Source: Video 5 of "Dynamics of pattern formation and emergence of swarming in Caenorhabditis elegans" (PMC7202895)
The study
The authors place large numbers of worms on bacterial food on agar, control the ambient oxygen, and combine imaging with a mathematical model to ask how oxygen sensing, population density and bacteria affect the worms' collective behaviour.

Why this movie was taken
It compares two strains at high population density under different ambient oxygen levels. There are six panels: the top row is N2, the laboratory reference strain, and the bottom row is npr-1, a strain that differs in its response to oxygen. The circular region in each panel is the bacterial lawn. The green label gives the oxygen level (%). All panels read 1% in the first frame; in the last frame the left, middle and right columns read 7%, 16% and 21%. Worms were filmed in a chamber supplied with a controlled oxygen/nitrogen mixture. The images are greyscale, with no fluorescent marker; worms appear dark. No clock or scale bar is visible in the frames supplied, and the frame interval is not stated.

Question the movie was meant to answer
How are the worms distributed on and around the lawn over time at each oxygen level, and does this differ between the two strains?

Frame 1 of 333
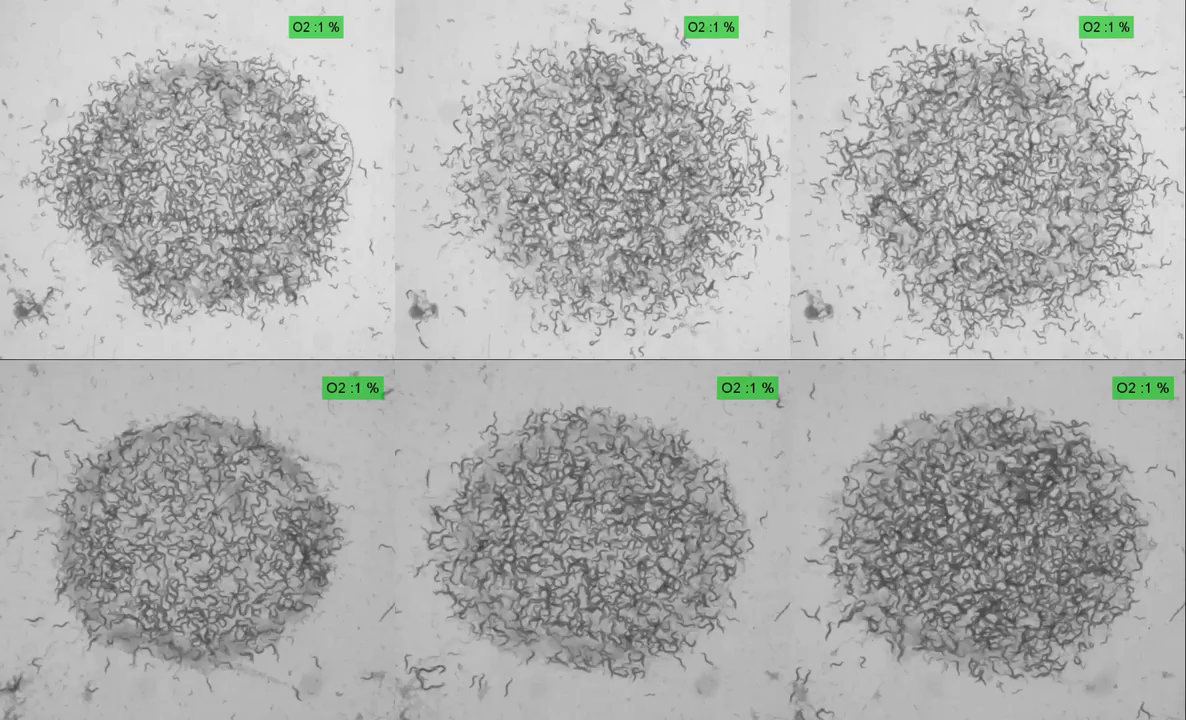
Each panel holds a small ecosystem in which thousands of worms feed on a bacterial lawn, and both worms and bacteria consume oxygen that must diffuse in from the gas above. From other work, C. elegans senses rising oxygen through the URX, AQR and PQR neurons, using soluble guanylate cyclases such as GCY-35 and GCY-36, and generally prefers intermediate levels, avoiding both 21% and severe hypoxia. N2 carries a highly active NPR-1 neuropeptide receptor that dampens this circuit on food. npr-1 worms lack that brake, so they react strongly to high oxygen and typically aggregate, and crowding can lower oxygen locally. The experiment asks whether raising ambient oxygen makes a dense population gather, and whether N2 can do so too.

At 1% oxygen, both strains are spread across almost the whole lawn, with individual bodies distinguishable and only modest local crowding, such as the darker patches in the npr-1 populations. Few worms roam the bare agar, although N2 spills somewhat past the food edge in two panels. With ambient oxygen already this low, crowding would probably deplete it further, so clustering offers no advantage. A single frame cannot show how fast the worms are moving, or whether this distribution is stable.

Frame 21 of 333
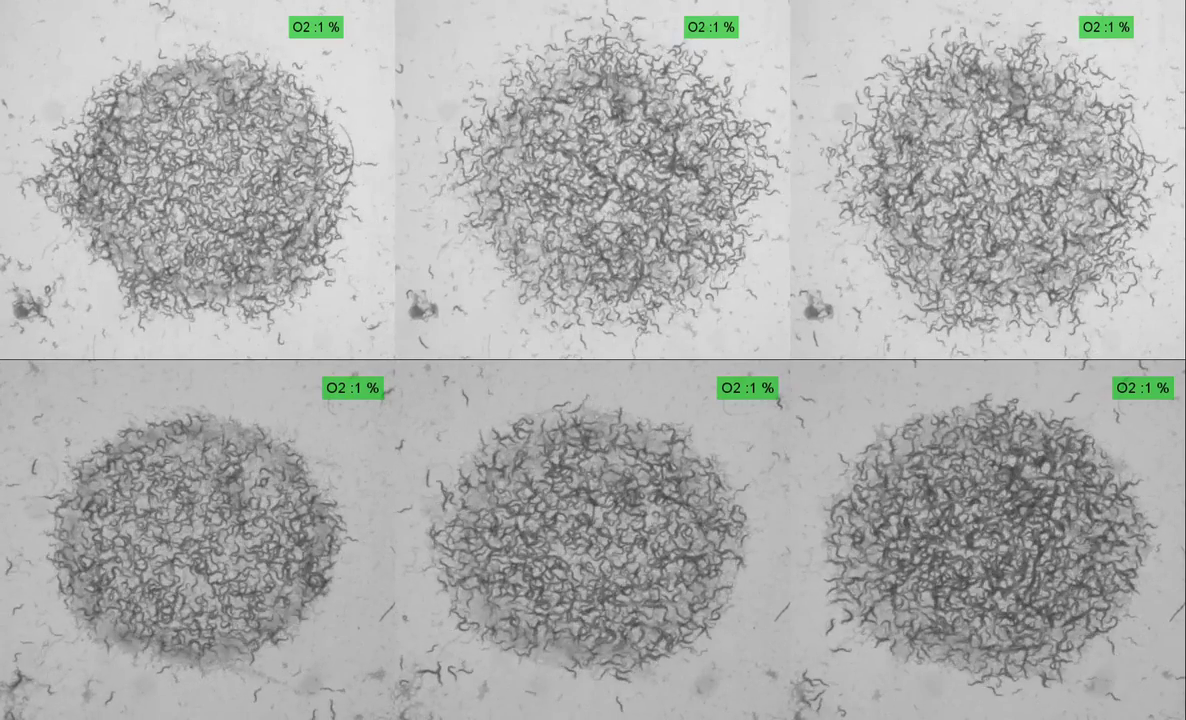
The worms are active, and their spread-out distribution is holding at 1% oxygen. Individual bodies change position and posture throughout both strains, yet each population still covers nearly its whole lawn. The local crowds do not grow: the thick strand of N2 in one population has loosened, and so has the dense npr-1 patch at the margin of another, while the densest npr-1 population remains unevenly packed. This suggests that worms leave crowds about as readily as they join them, so chance encounters do not seed aggregates.

Probably the oxygen inside any crowd is already below what either strain prefers, which would favour moving on, although food keeps most worms on the lawn. The lack of npr-1 clustering here suggests that losing the NPR-1 brake is not enough by itself to cause aggregation. This steady state is the baseline for the coming oxygen rise.

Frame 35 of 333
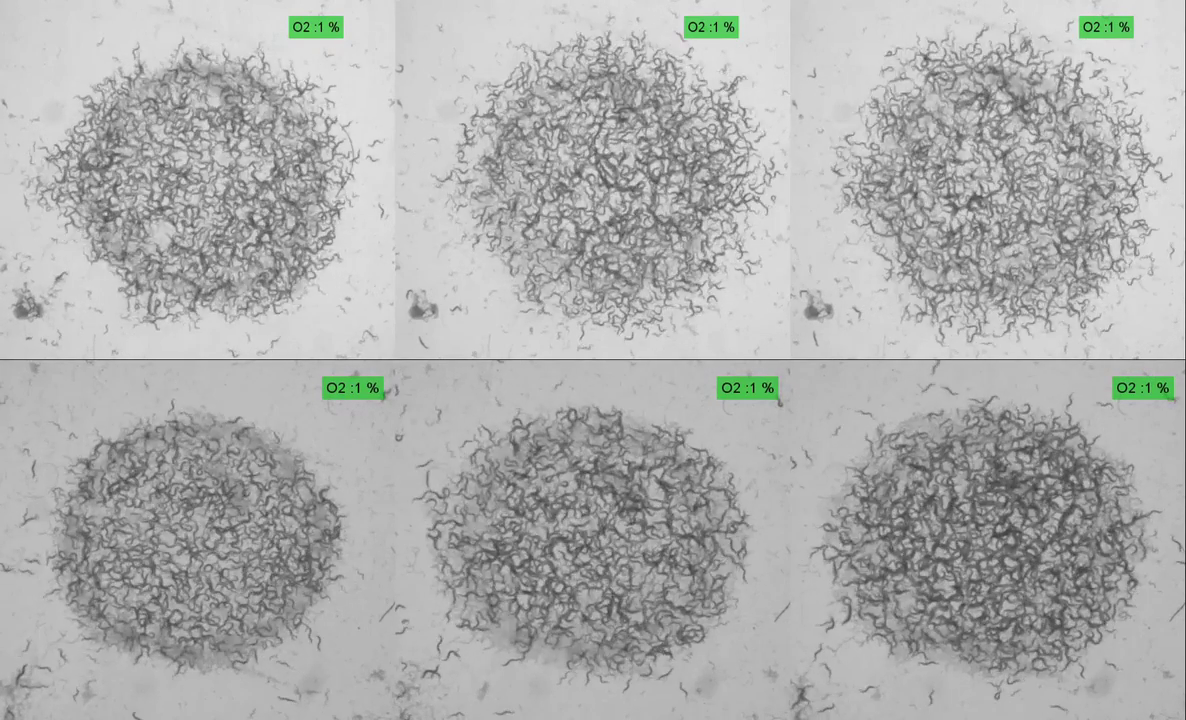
The populations stay dispersed at 1% oxygen, and the small-scale packing keeps turning over without building into aggregates. In one N2 population, a file of worms assembles along the lawn margin and breaks up again within the interval. In another, a small clearing opens among the feeding worms, but its neighbours do not gather into a lasting clump. The npr-1 worms also rearrange while still covering most of their lawns, and the densest population stays unevenly packed, much as before.

The absence of progressive clustering over this longer stretch supports the idea that crowding brings no net benefit here. Probably the oxygen-sensing neurons that drive escape from high oxygen are little activated, so the NPR-1 difference has little to act on. Respiration by worms and bacteria may even make thick food or crowds too hypoxic to favour staying. Food limits dispersal in both strains, although N2 still fringes the lawn edge more than npr-1, a modest difference that could also reflect lawn shape or worm number.

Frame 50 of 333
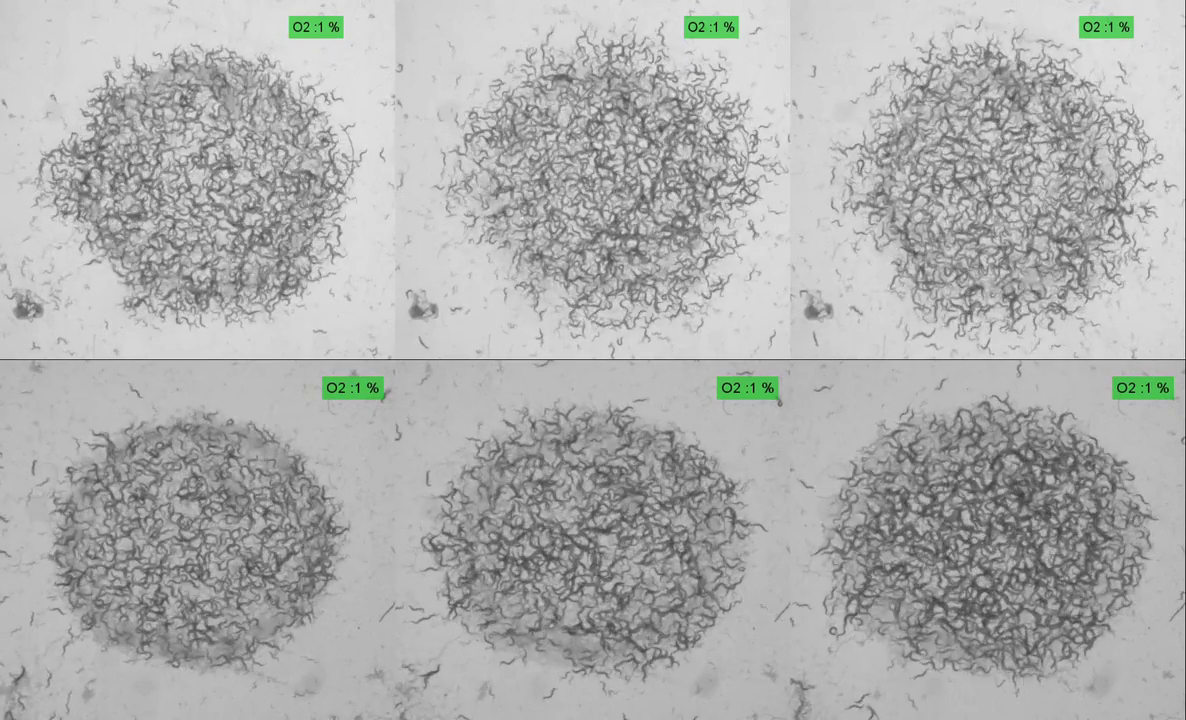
Both strains remain dispersed at 1% oxygen, and the distribution looks like a dynamic steady state in which individuals keep moving but the population does not reorganise. The clearing noted earlier among the feeding N2 worms has filled in again, and crowded strands in another N2 population have loosened while worms pack together elsewhere. Gaps therefore refill as crowds dissolve, as expected if worms explore food without a strong attraction to neighbours.

The npr-1 worms also exchange positions without condensing. Their densest population stays darkest through its interior, but this region neither sharpens into a clump nor empties the surrounding food, so it probably reflects high worm number more than active aggregation. Few worms of either strain leave for bare agar, so food still appears to outweigh any drive to escape low oxygen there. With oxygen unchanged, nothing yet separates the strains' collective responses.

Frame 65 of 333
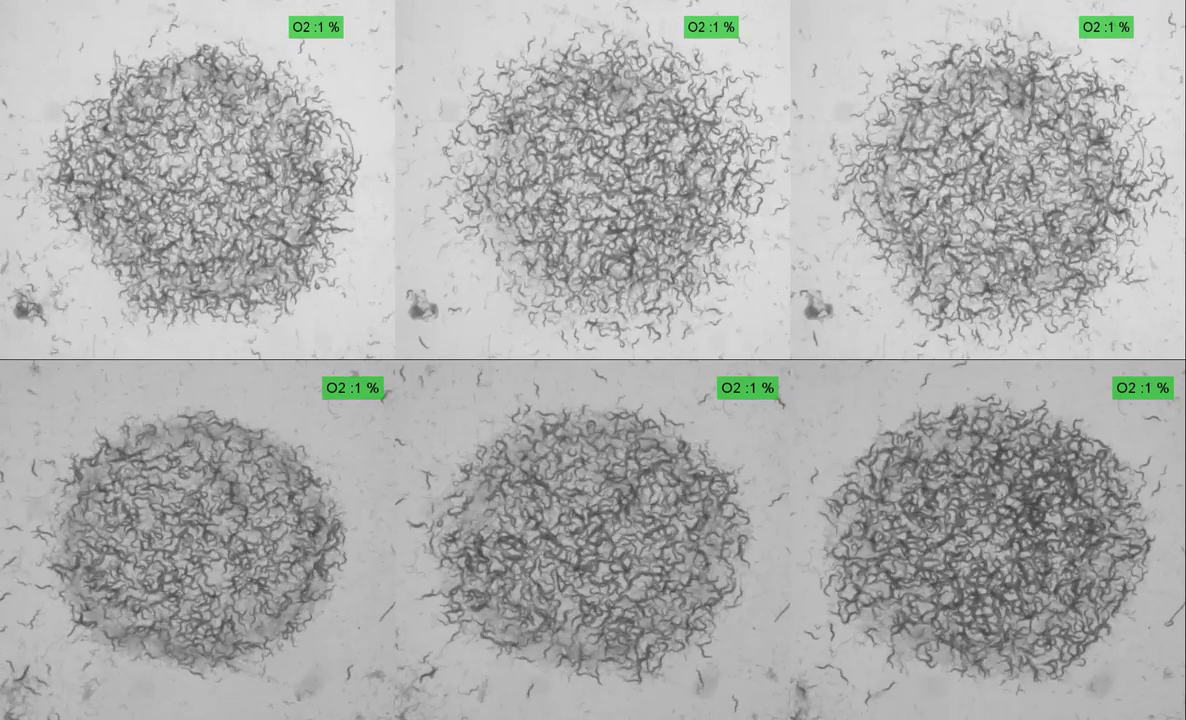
The populations remain dispersed at 1% oxygen, and both strains keep crawling at the same brisk rate as before. Worms rearrange locally everywhere, with no lawn-wide aggregation. In one N2 population, worms briefly thicken near the lawn margin late in the interval, but this lies over a fixed shadow that sits in the same place in every N2 view, so it is weak evidence of gathering.

The densest npr-1 population seems to hold a crowded zone off-centre in the lawn, but its darkest point also coincides with a fixed shadow shared by the other npr-1 views. Around that shadow, worms are packed about as densely as elsewhere on the food, so there is no clear sign of local retention.

The rapid movement fits hypoxia escape. In other work, feeding worms switched from 7% to 1% oxygen crawl fast for as long as oxygen stays low, and N2 and npr-1 respond alike (PMC9249223). Restless worms would break contacts as fast as they make them, which probably explains why neither strain clusters.

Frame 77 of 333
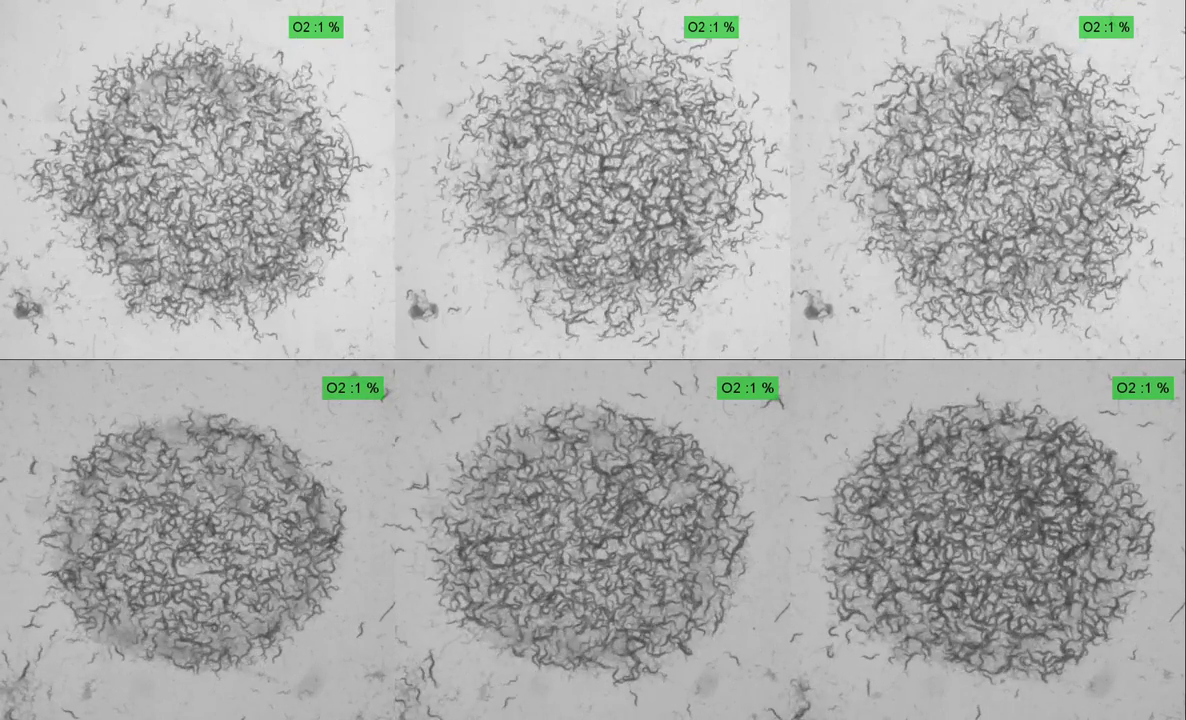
Both strains hold their dispersed state at 1% oxygen: worms keep moving and exchanging neighbours, and neither population condenses or abandons its food. A loose loop of N2 worms curls near the lawn margin through the middle of the interval, but it overlies the fixed shadow there, which exaggerates its darkness and permanence. It recruits no visible stream of worms.

In the densest npr-1 population, worms keep shifting across the lawn, and the dark off-centre spot again stays on its fixed shadow without growing. Movement and overall clumpiness have stayed nearly level in all six populations throughout this baseline, so arrivals at crowds and departures from them roughly balance. Probably the aggregation drive expected in npr-1 remains unengaged because ambient oxygen is already low, while food keeps nearly all worms of both strains on or close to the lawn.

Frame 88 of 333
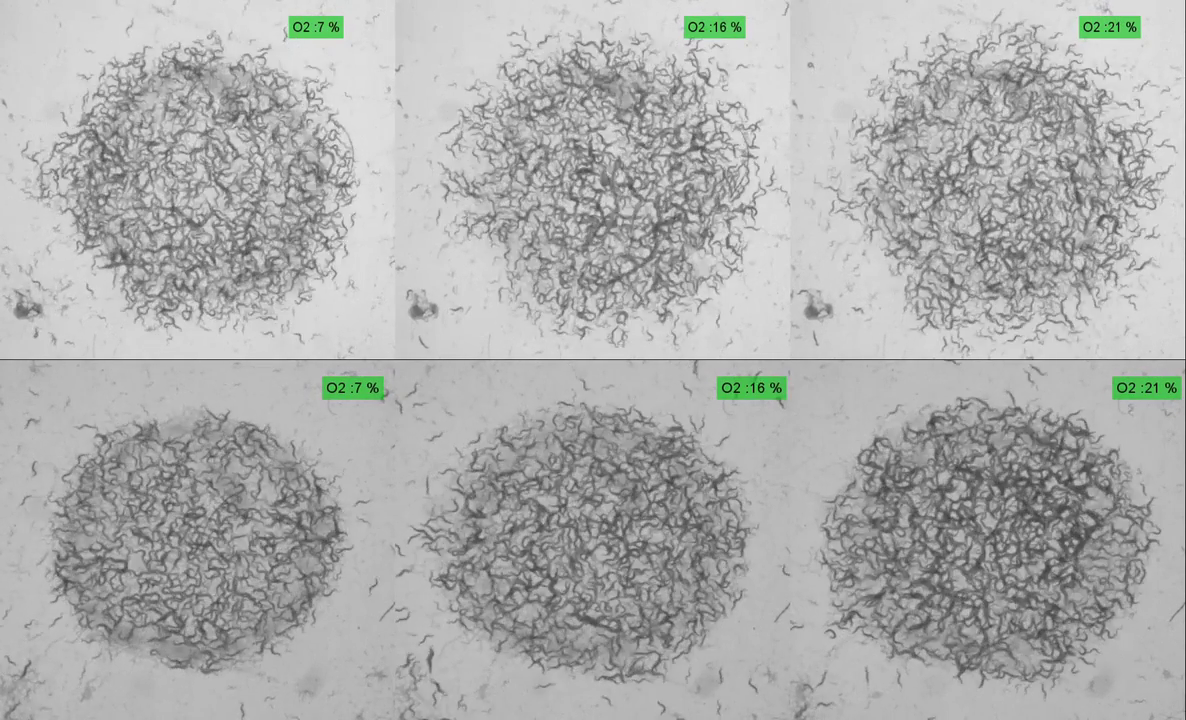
The oxygen step has now arrived, ending the 1% baseline: the labels change at frame 86, so the worms have had only about two frames to respond. Both strains still cover their lawns and move no faster or slower than before. At 7%, neither population visibly reorganises. At 16%, N2 worms line up in a thicker strand across the lower lawn, and npr-1 form a short dense strand near their lower margin. At 21%, npr-1 worms pack into thicker cords beside a thinned patch at the lawn edge, but that thinning was already developing before the switch, so oxygen cannot be its only cause.

In other work, rising oxygen activates URX, AQR and PQR and evokes rapid responses, especially in npr-1 (PMC4440410). Here, strands also formed and dissolved at 1%, so these could be chance. Respiration by bacteria and worms may also hold oxygen on the lawn below the labelled value. The test is whether the strands persist and recruit while the surrounding food empties.

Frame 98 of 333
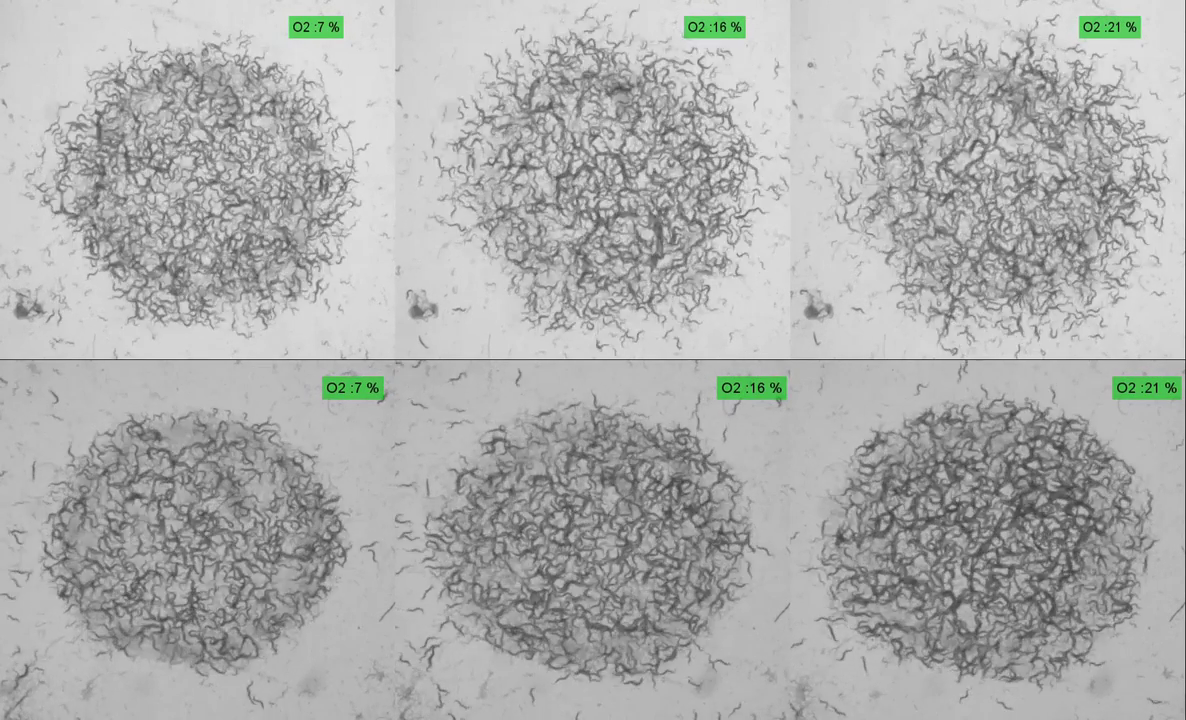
The worms have not yet answered the oxygen step in any clear way: both strains move about as fast as at 1%, and their packing stays close to what it was at low oxygen. The npr-1 worms at 21% form a thick mesh with a gap opening in the lower lawn by the end, but overall clumpiness there is unchanged. N2 at 21% also join into some longer strands around small clearings, a slight rise that is within ordinary turnover.

At 16%, the N2 strand I described breaks up, while a compact knot forms nearby and lasts through the second half of the interval. The short npr-1 strand at 16% also dissolves, so neither early strand passes the persistence test. At 7%, both strains stay dispersed.

The lack of a prompt change, even in npr-1, which normally responds strongly to 21%, suggests that worms on the lawn do not yet experience the labelled oxygen. Probably the chamber gas takes time to exchange, or bacteria and worms consume much of the oxygen as it diffuses in.

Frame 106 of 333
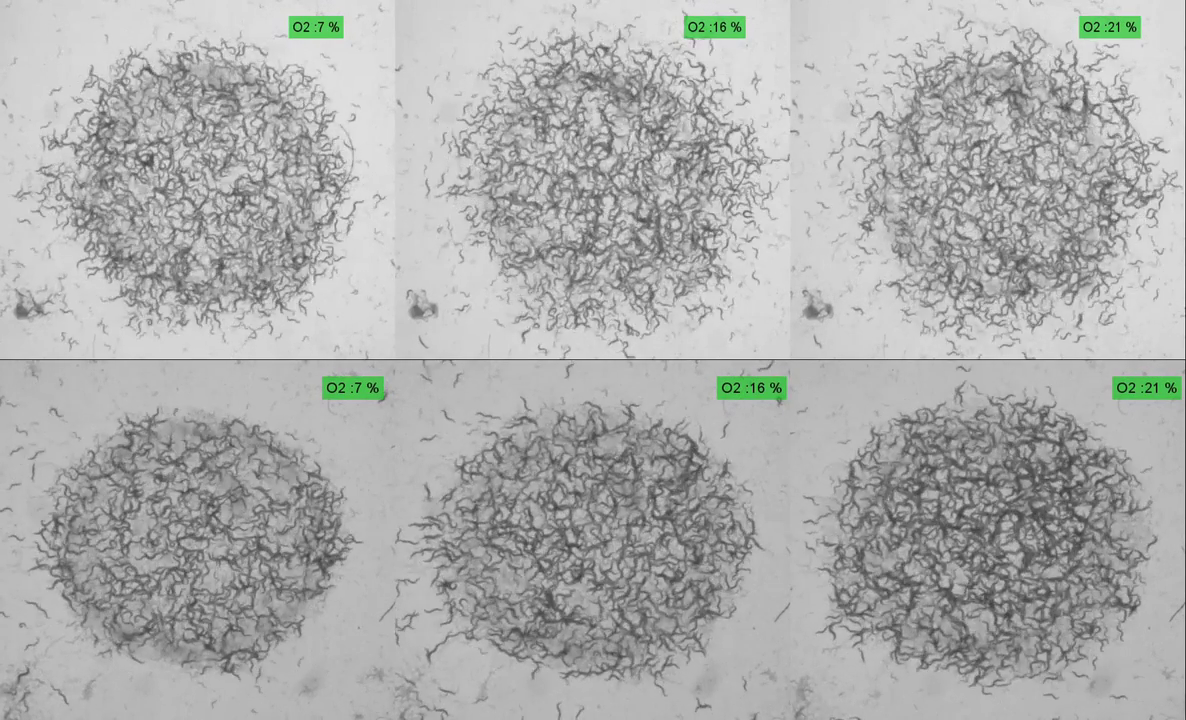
All six populations remain spread across their food and as mobile as at 1%, so the oxygen step has still not changed how the worms move on the lawn. In N2 at 21%, the long strands around small clearings come apart over the first half of the interval. The npr-1 worms at 21% refill the gap in the lower lawn, and their mesh stays the densest without coarsening. This is the same turnover seen at 1%.

A subtler change is at the margin: more worms of both strains now occupy the agar just outside the food than during the baseline, most clearly in N2. If oxygen is rising first where bacteria and worms are sparse, the fringe may be becoming tolerable before the crowded lawn does, but worms leaving a still oxygen-poor lawn would look similar.

Probably oxygen within the lawn still lags behind the chamber gas, because dense feeders and bacteria consume it as it diffuses in. At 7%, a small N2 knot appears late, too briefly to interpret. No difference in clustering has emerged between the strains.

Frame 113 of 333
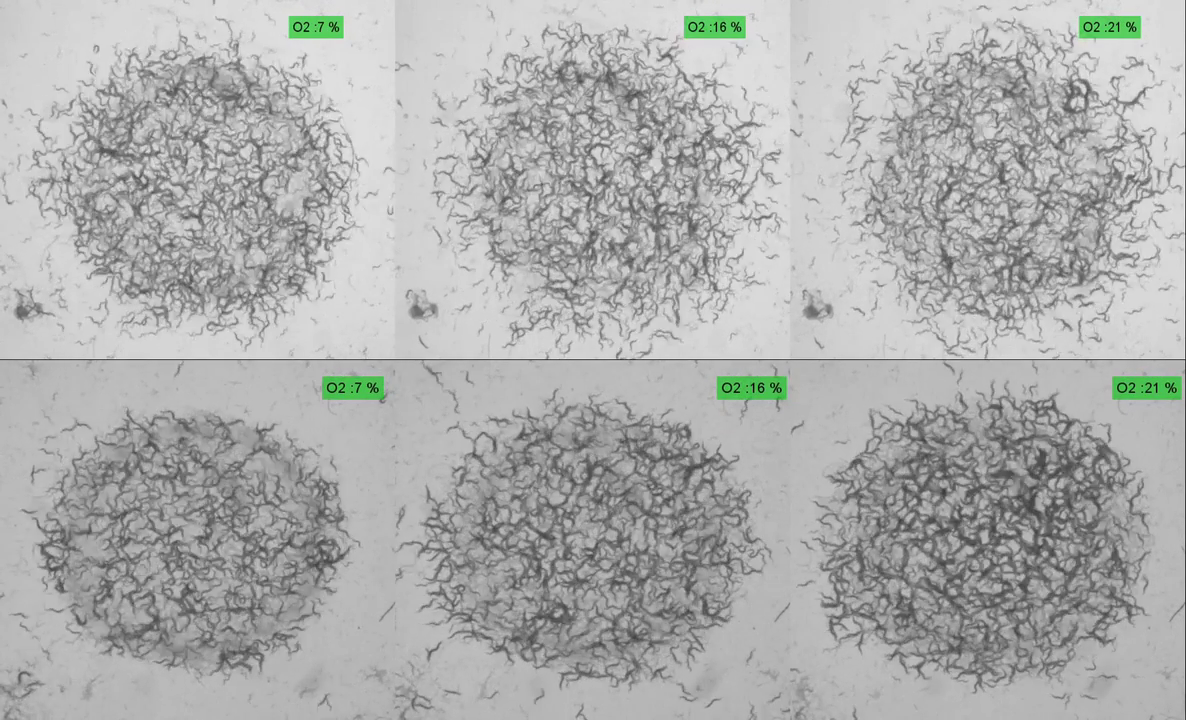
The worms at 16% and 21% are beginning to slow down, in both strains, while those at 7% keep their full pace. By the end of the interval, frame-to-frame displacement at the two higher levels has fallen roughly 10–20% below its 1% level. This is the first clear response to oxygen, and it probably means that oxygen on the lawn has finally risen enough to relieve the hypoxia that kept the worms roaming.

Worms of both strains also spread further past the food edge, N2 more than npr-1. At 21%, a loose N2 strand near the upper lawn margin tightens into a compact ring around the middle of the interval and stays to the end, although nearby worms still change position and the surrounding food has not emptied. It could be a first sheltering site, where neighbours' respiration lowers oxygen, or simply a contact that lasts longer because its members are slowing.

The npr-1 worms show no lasting coarsening at any level. At 16%, a small npr-1 knot appears low in the lawn, while N2 strands only rearrange. The 7% N2 knot loosens.

